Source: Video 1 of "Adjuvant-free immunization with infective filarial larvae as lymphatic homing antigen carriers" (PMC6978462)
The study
The authors covalently attach fluorescent dyes, biotin or a foreign protein (chicken ovalbumin) to amino groups on proteins of live infective third-stage (L3) larvae of the parasitic nematode Litomosoides sigmodontis. They examine the larvae in culture and after injection into mouse skin, and test whether they can serve as vaccine carriers.

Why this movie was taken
It belongs to the first check of what labelling does to the larvae, before any are put into mice. Larvae isolated from the mite vector were labelled with FITC (fluorescein isothiocyanate), washed and filmed in cell culture medium. Green is FITC bound to larval proteins; there is no second marker. Single panel, apparently epifluorescence as for the matching figure panel. Snapshots are stated to be 0.2 s apart; the file holds 7 frames, fewer than the stated 2 s at 10 fps would give, so the total time covered is uncertain. No clock or scale bar is visible in the frames shown.

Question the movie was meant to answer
How do the larvae behave in culture after their proteins have been labelled with FITC, and how are they arranged?

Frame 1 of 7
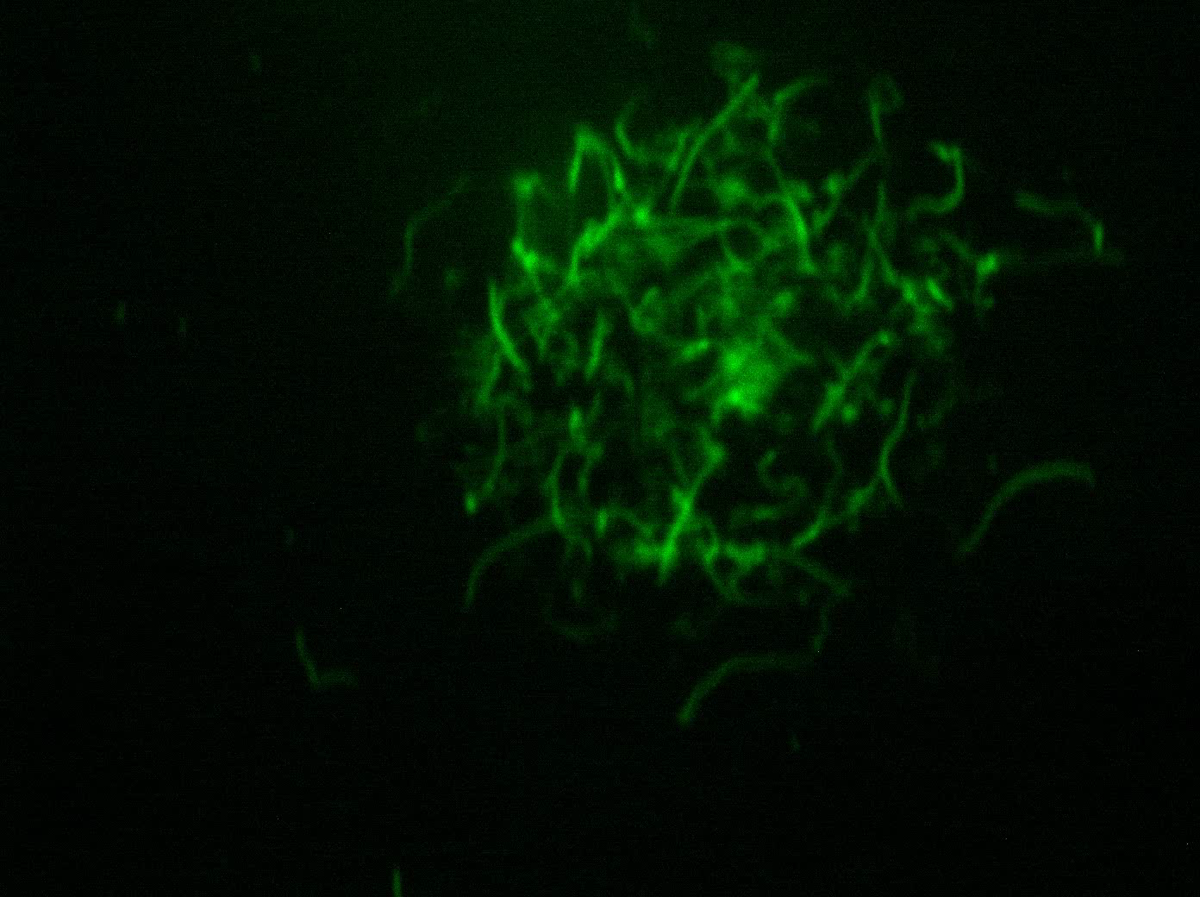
These are infective L3 larvae of *Litomosoides sigmodontis*, the stage a mite passes to its rodent host, which must crawl through skin and tissue. Each larva is a pressurised tube: a flexible, collagen-rich cuticle encloses fluid and longitudinal muscle bands. In nematodes generally, alternating contraction of opposing bands bends the body against that internal pressure, producing waves and coils. FITC reacts covalently with exposed amino groups, mainly lysines. Cuticle proteins are obvious targets, but the dye is small and the authors describe FITC and TRITC as also staining the intestine and other internal structures; this view cannot separate surface from internal label. The experiment asks whether larvae carrying this chemical load still use their neuromuscular system, and whether they stay apart or gather.

At the start, most larvae lie in a loose, roughly round tangle, with a few separate at its edge and beyond. FITC outlines whole bodies, so labelling is not confined to one end. The brightest spots, at crossings and in the crowded centre, probably reflect stacked and blurred worms rather than heavier labelling. Larvae are held straight, arched, hooked or S-shaped, a variety that fits active bending, but one frame cannot prove it. The tangle could reflect mutual entwining, surface stickiness after labelling, or simple settling together; later frames can test movement, but without unlabelled larvae not FITC's role.

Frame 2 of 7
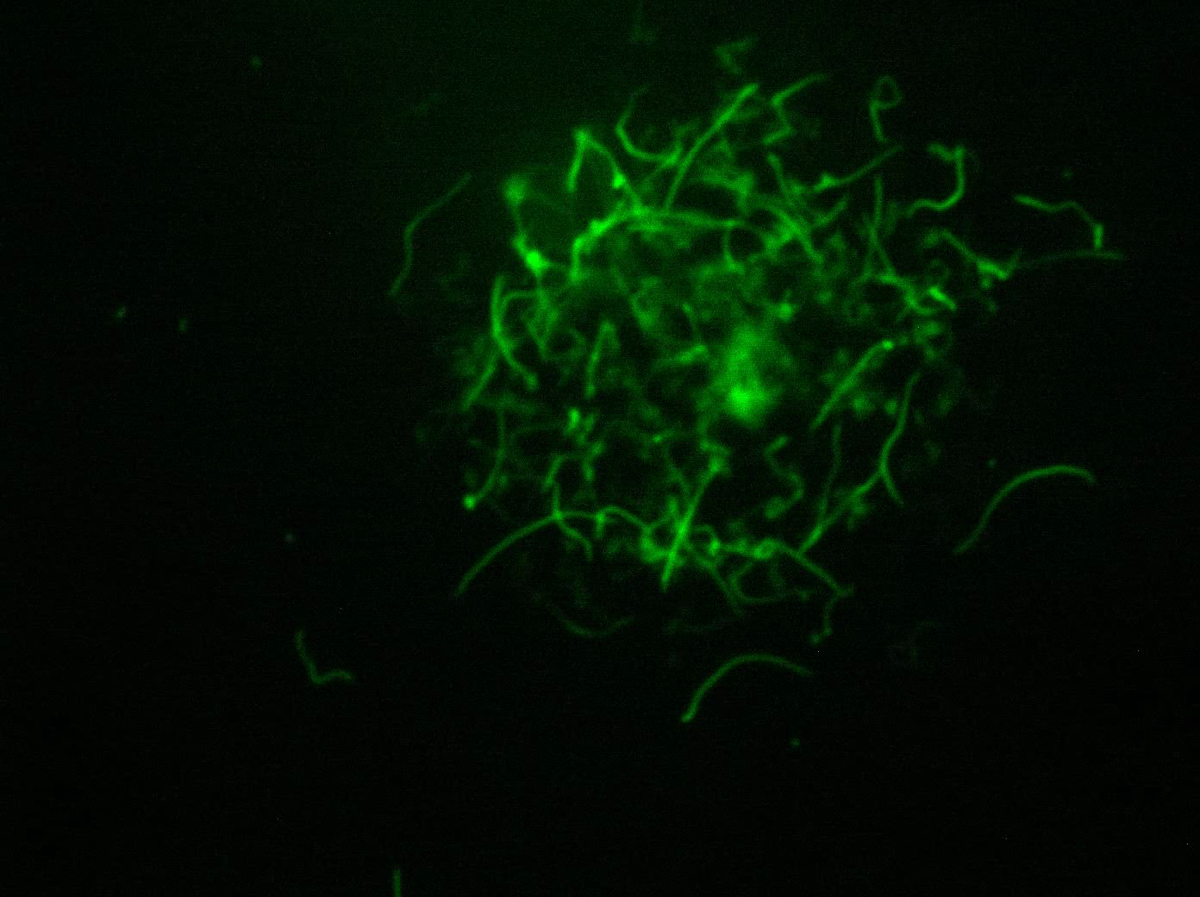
Some of the labelled larvae appear to be bending, which would mean their muscles still work after FITC coupling. The first image was smeared along one axis, stationary specks included, so much of the apparent change is only that smear clearing. Not all of it is: a small larva in the lower part of the tangle stretches from a rounded S into a longer, sharper zigzag, and the lone larva just below the tangle goes from a flattened arch to a steeper one. Stationary specks elsewhere hold their positions, so drift of the whole dish is unlikely. Such local reshaping fits one muscle band shortening while the opposite one relaxes, although neighbours could push worms inside the tangle.

Activity is uneven. The angular larva and the broadly arched one lying apart keep nearly the same posture; they may be pausing, and one interval cannot show damage. The tangle keeps its outline, so bending is not yet producing dispersal. Many bright patches resolve into crossing bodies, supporting overlap over heavier labelling, while the centre stays blurred, probably a deeper stack of larvae.

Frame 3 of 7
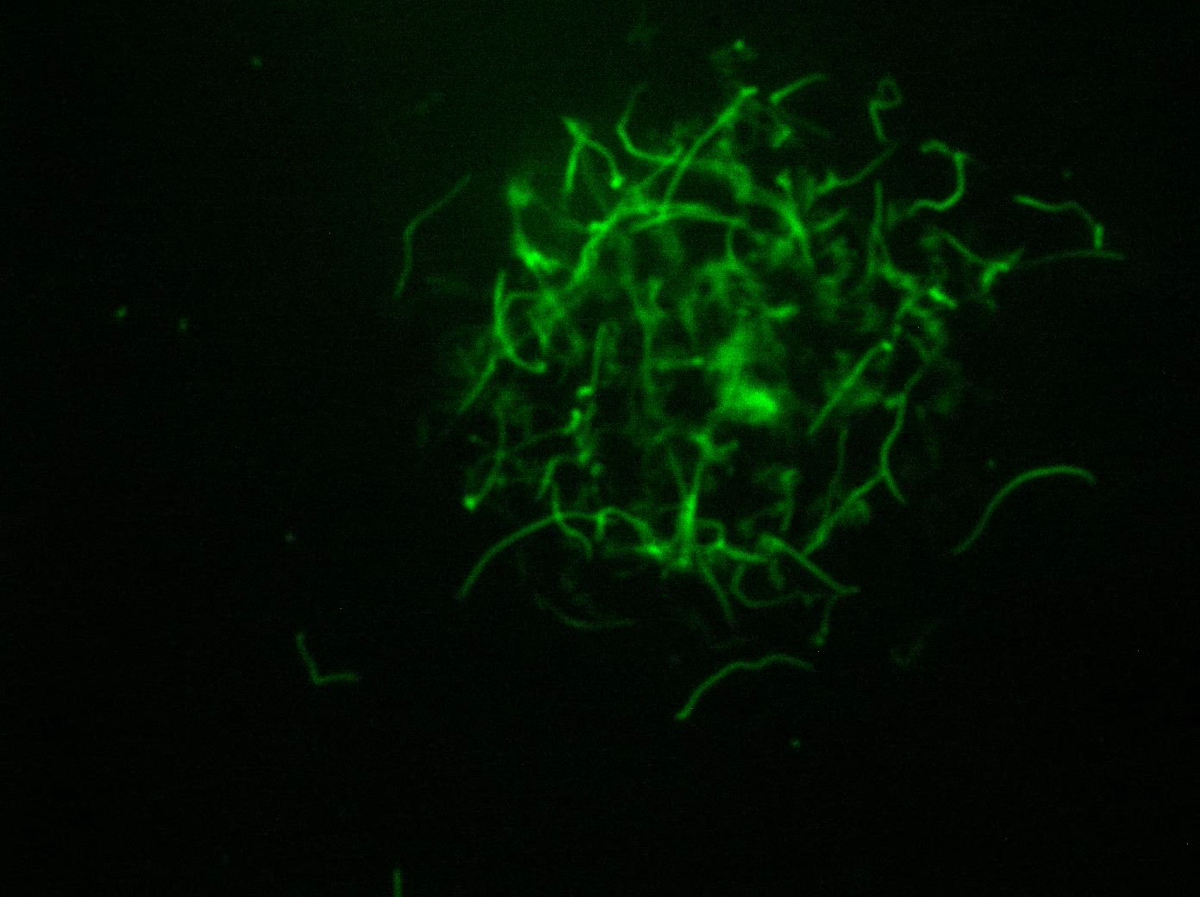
Labelled larvae are bending under their own muscle power, so FITC coupling has not paralysed them. The best evidence is the lone larva below the tangle: its smooth arch becomes a shallow wave with an extra dip mid-body while nearby specks stay put. No visible neighbour touches it at the dip, although one larva hanging from the tangle ends close to one of its tips. Opposing muscle bands are therefore probably contracting at different places along its body, which strengthens the earlier, tentative reading. At the tangle's left edge another larva curls its free end into a hook, and the small zigzag larva in the lower part loses that shape, perhaps partly by tilting out of focus.

The bends reverse or change within one interval, yet the larvae hardly travel. Other recordings of this species fit that: a larva free in medium moved rapidly but without coordination, having no grip on its surroundings, whereas in subcutaneous tissue one progressed in coordinated S-shaped waves by leaning on the tissue [PMC1177976]. The bright core also changes shape, suggesting that deeper worms move too, while the tangle keeps its outline. The broadly arched larva remains nearly still, so activity still differs between individuals.

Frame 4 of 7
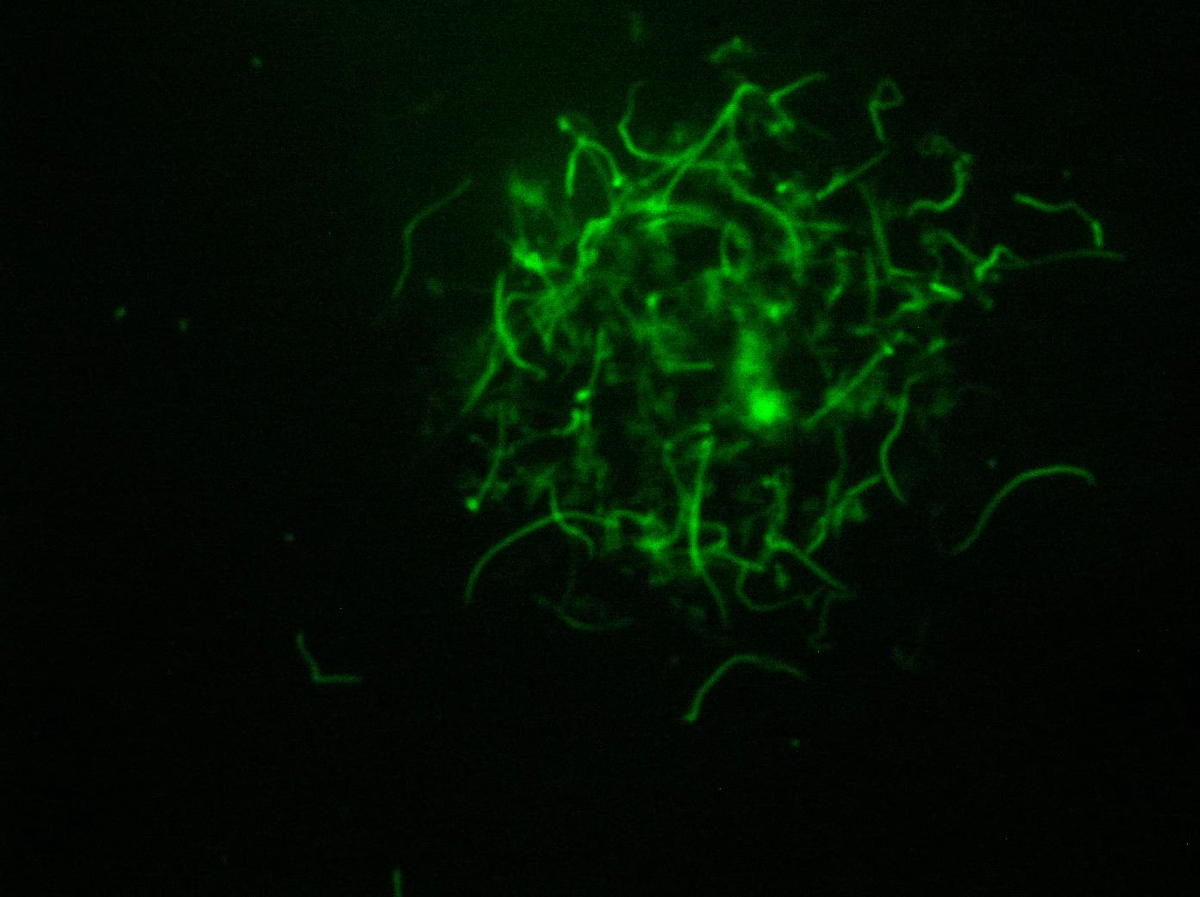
The larvae keep flexing back and forth rather than holding a fixed contraction, which argues that their muscles both shorten and relax after labelling. The lone larva below the tangle shows this best: its mid-body dip disappears and it returns to a smooth, steeper arch with its ends closer together. It barely changes place, so the cycle of bending still yields little travel.

Inside the tangle, a body near the upper centre now forms a closed loop, either by coiling or by tilting into focus. At the right margin, two larvae that seemed joined in a Y now show a small gap. If they were truly touching rather than overlapping in depth, that contact was not permanent, which weakens the idea of firm gluing there, though looser stickiness or entwining remains possible. The bright core reshapes again, consistent with deeper worms shifting. The broadly arched larva stays still and the angular one shifts only the lie of its shorter arm, so activity remains uneven, and the group shows no dispersal.

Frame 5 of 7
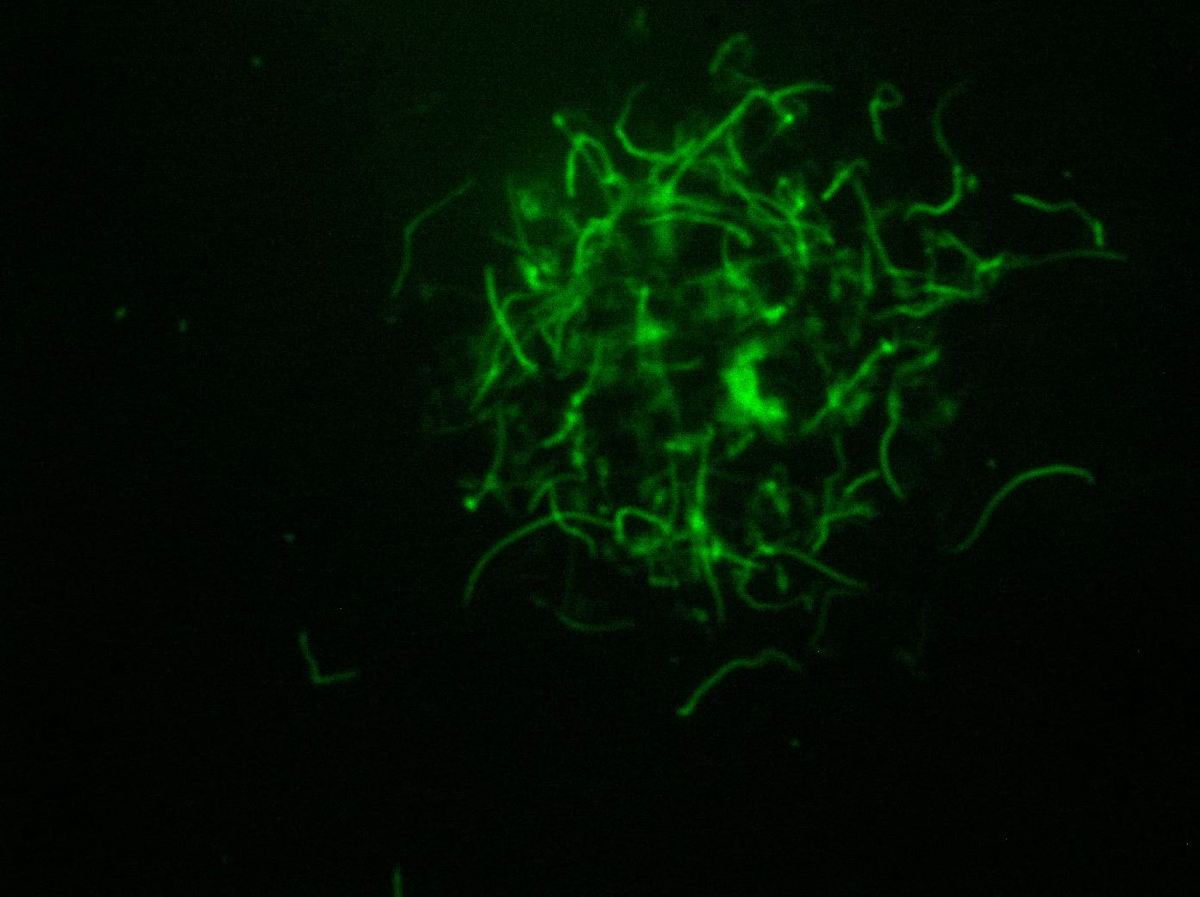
Labelled larvae alternate between postures, as expected if their nerves still switch contraction from one muscle band to the other. The lone larva below the tangle changes from a smooth arch back to a shallow wave with a dip just past mid-body, echoing its earlier shape without really travelling. At the tangle's left edge, a C-shaped larva straightens, while one at the upper right unfolds a slender end outward, although part of that end may have risen into focus. Straightening probably combines muscle relaxation with the elastic recoil of the pressurised body.

Within the tangle, the upper loop disappears and another appears in the lower part, so coils can be brief. The bright core becomes a crescent, again suggesting that stacked worms rearrange. At the right margin, the gap between the two larvae stays open and is slightly clearer, so the earlier Y was not a fixed join, though overlap in depth could still explain it. The angular larva, nearly still until now, begins to close its bend, from about 113° to 100°, so it is not simply inert debris, though nothing here proves muscle action. The broadly arched larva remains still, and the cluster persists despite vigorous bending.

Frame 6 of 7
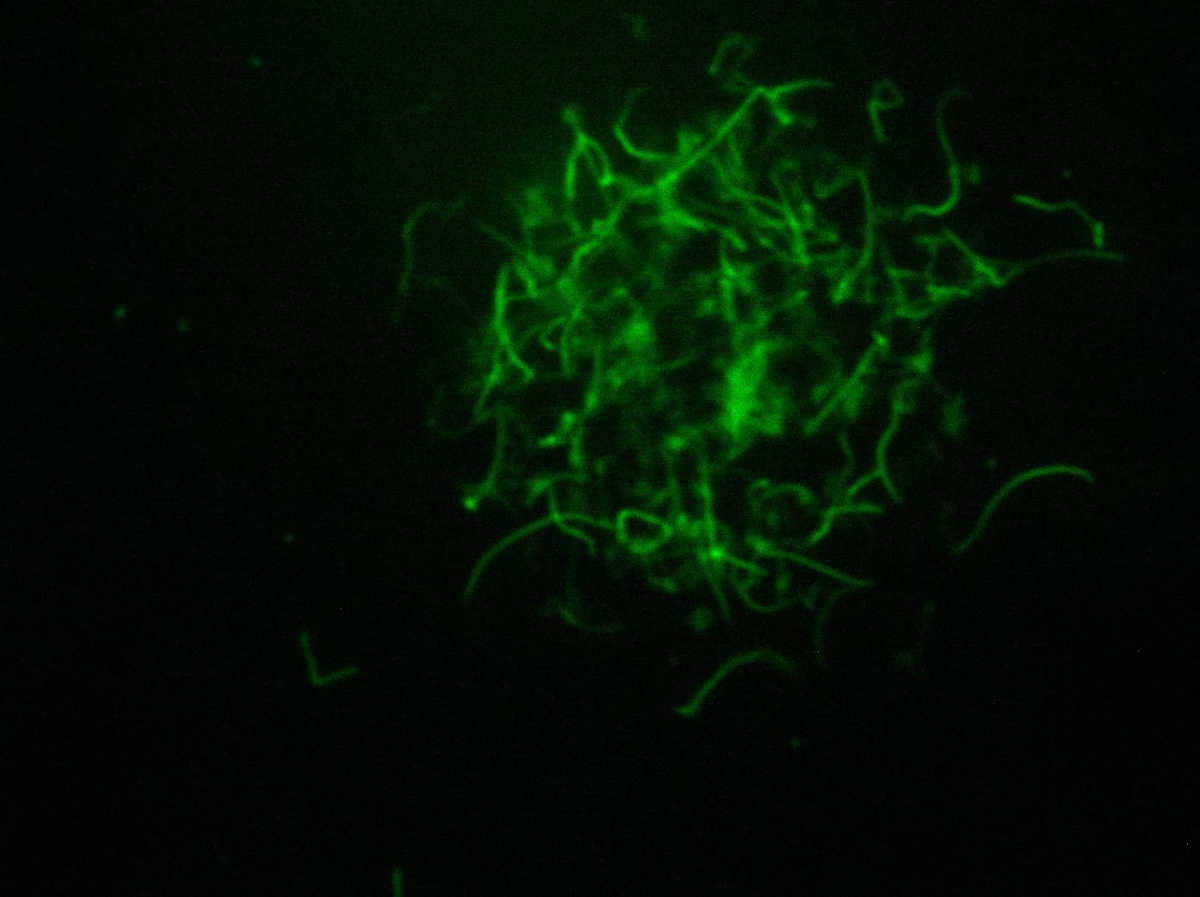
The larvae keep cycling between bend and counter-bend, the pattern expected if nerves still drive opposing muscle bands in turn. The lone larva below the tangle loses its dip and returns to a smooth arch. It has now swapped arch and wave in each interval since frame 2, suggesting a repeating cycle of about two frames (0.4 s only if the stated spacing is right), though sampling this sparse could disguise a faster beat. A second isolated larva, off the tangle's upper left, supports active bending: its straight upper half curves over while its lower half stays almost in place. At the left edge, the larva that had straightened bends again slightly, so straightening was one phase of its movement.

The lower loop persists and looks more closed, so coils are not all fleeting. The crescent in the core spreads into a broader, dimmer patch; stacked worms may be shifting in depth, but the whole view softens here, so part of this is focus. The angular larva closes its bend further, to about 90°, with its shorter arm swinging toward the longer one while the corner stays put. It may be slowly contracting, or moved by fluid. The broadly arched larva stays still, and the cluster holds together.

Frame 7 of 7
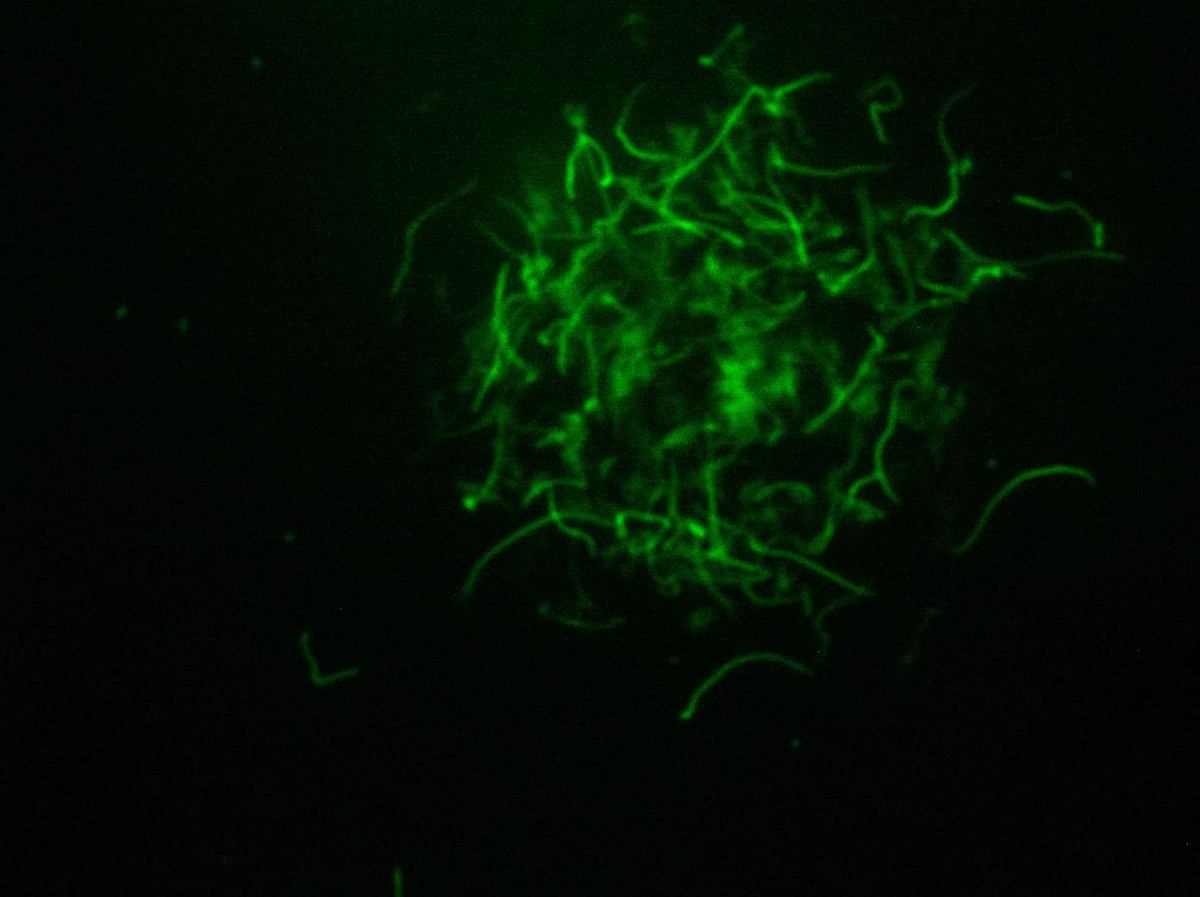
Labelled larvae are still bending and straightening at the end of the clip, so FITC coupling has left neuromuscular function working in many of them. The isolated larva off the tangle's upper left straightens its curled upper half while its lower half barely moves, reversing its last bend. A small hooked larva above the tangle now appears as a short rod with one bright end, so it has uncurled or tipped that end toward the lens. At the upper right, a larva whose end had been curled into a ring opens that ring slightly. The closed loop in the lower part opens too, so that coil was transient after all.

The lone larva below the tangle stays in a smooth arch, only slightly more open, which breaks its alternation and undercuts the regular two-frame cycle I proposed. Its beat is probably irregular or undersampled.

The bright core splits into lobes, probably as stacked worms shift. The angular larva holds the tighter bend it reached, and the broadly arched one still has not moved; for the latter, pausing, weakness and death cannot be told apart here. The cluster outlasts all this movement without dispersing, but whether entwining, settling or label-related stickiness holds it together needs unlabelled controls.

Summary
Each L3 larva is a pressurised, cuticle-covered tube. In nematodes generally, opposing longitudinal muscle bands bend such a body, and elastic recoil helps straighten it. FITC marks whole larvae here; the authors describe the dye as staining internal structures as well as the surface. If frames are 0.2 s apart, the clip spans about 1.2 s, but that spacing is uncertain: the clock in the study's Video 2 runs at about 0.9 s per frame where 0.4 s is stated.

On the stated spacing, at 0 s most larvae lie in a roundish tangle, with a few outside. At 0.4 s the lone larva below the tangle has changed from arch to shallow wave, and at 0.6 s it arches again. By 0.8 s a larva at the upper right has unfolded its hooked end. At 1.0 s the isolated larva off the upper left curls one half, then straightens by 1.2 s. A loop in the lower tangle appears at 0.8 s, is closed at 1.0 s and open at 1.2 s. The bright core keeps changing, probably as stacked worms shift. Larvae bend in place and travel little, as expected where they have no grip on their surroundings [PMC1177976], so the cluster persists. A few isolated larvae barely move.

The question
The movie answers it partly. Many FITC-labelled larvae stay motile, bending and straightening: frames 3 and 4 show this in the lone larva below the tangle, and frames 6 and 7 in the isolated one at the upper left. No visible neighbour touches either at the part that bends. Most larvae are gathered in one entangled cluster throughout frames 1 to 7, with a few lying apart. That arrangement is clear, but its cause and formation are not: the cluster already exists in frame 1, and no unlabelled larvae are shown. The clip therefore cannot say whether labelling slows larvae, makes them sticky or harms them later, and it does not test migration or infectivity. The authors also report that FITC-labelled larvae die under constant blue light, so the illumination could itself reduce movement.

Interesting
1. Some larvae move one half while the other stays put (upper-left larva, frames 6 and 7; upper-right larva, frames 4 to 6). This could be head-led searching or one end held to the dish or to neighbours. In Video 2 of the same study a FITC-labelled larva lying alone coils one end while the rest stays extended, so neighbours are not required. The pattern is fairly clear; the cause is a guess. Brightfield filming to identify heads, on non-adhesive dishes, would separate these.

2. The angular larva keeps a sharp mid-body bend but closes it, from about 107° to 113° in frames 2 to 4 to about 90° in frames 6 and 7, while nearby specks stay put. It may be slowly active, or a kinked, damaged body moved by local fluid. Confidence is low. Longer filming with a viability dye and gentle stimulation would test this.

3. One larva at the tangle's lower left edge keeps a bright tip throughout, unlike the shifting core. Label may collect at a body opening, in the gut or in secretions, or the tip may simply point toward the lens. Confidence is low. Confocal stacks of separated larvae would show which.

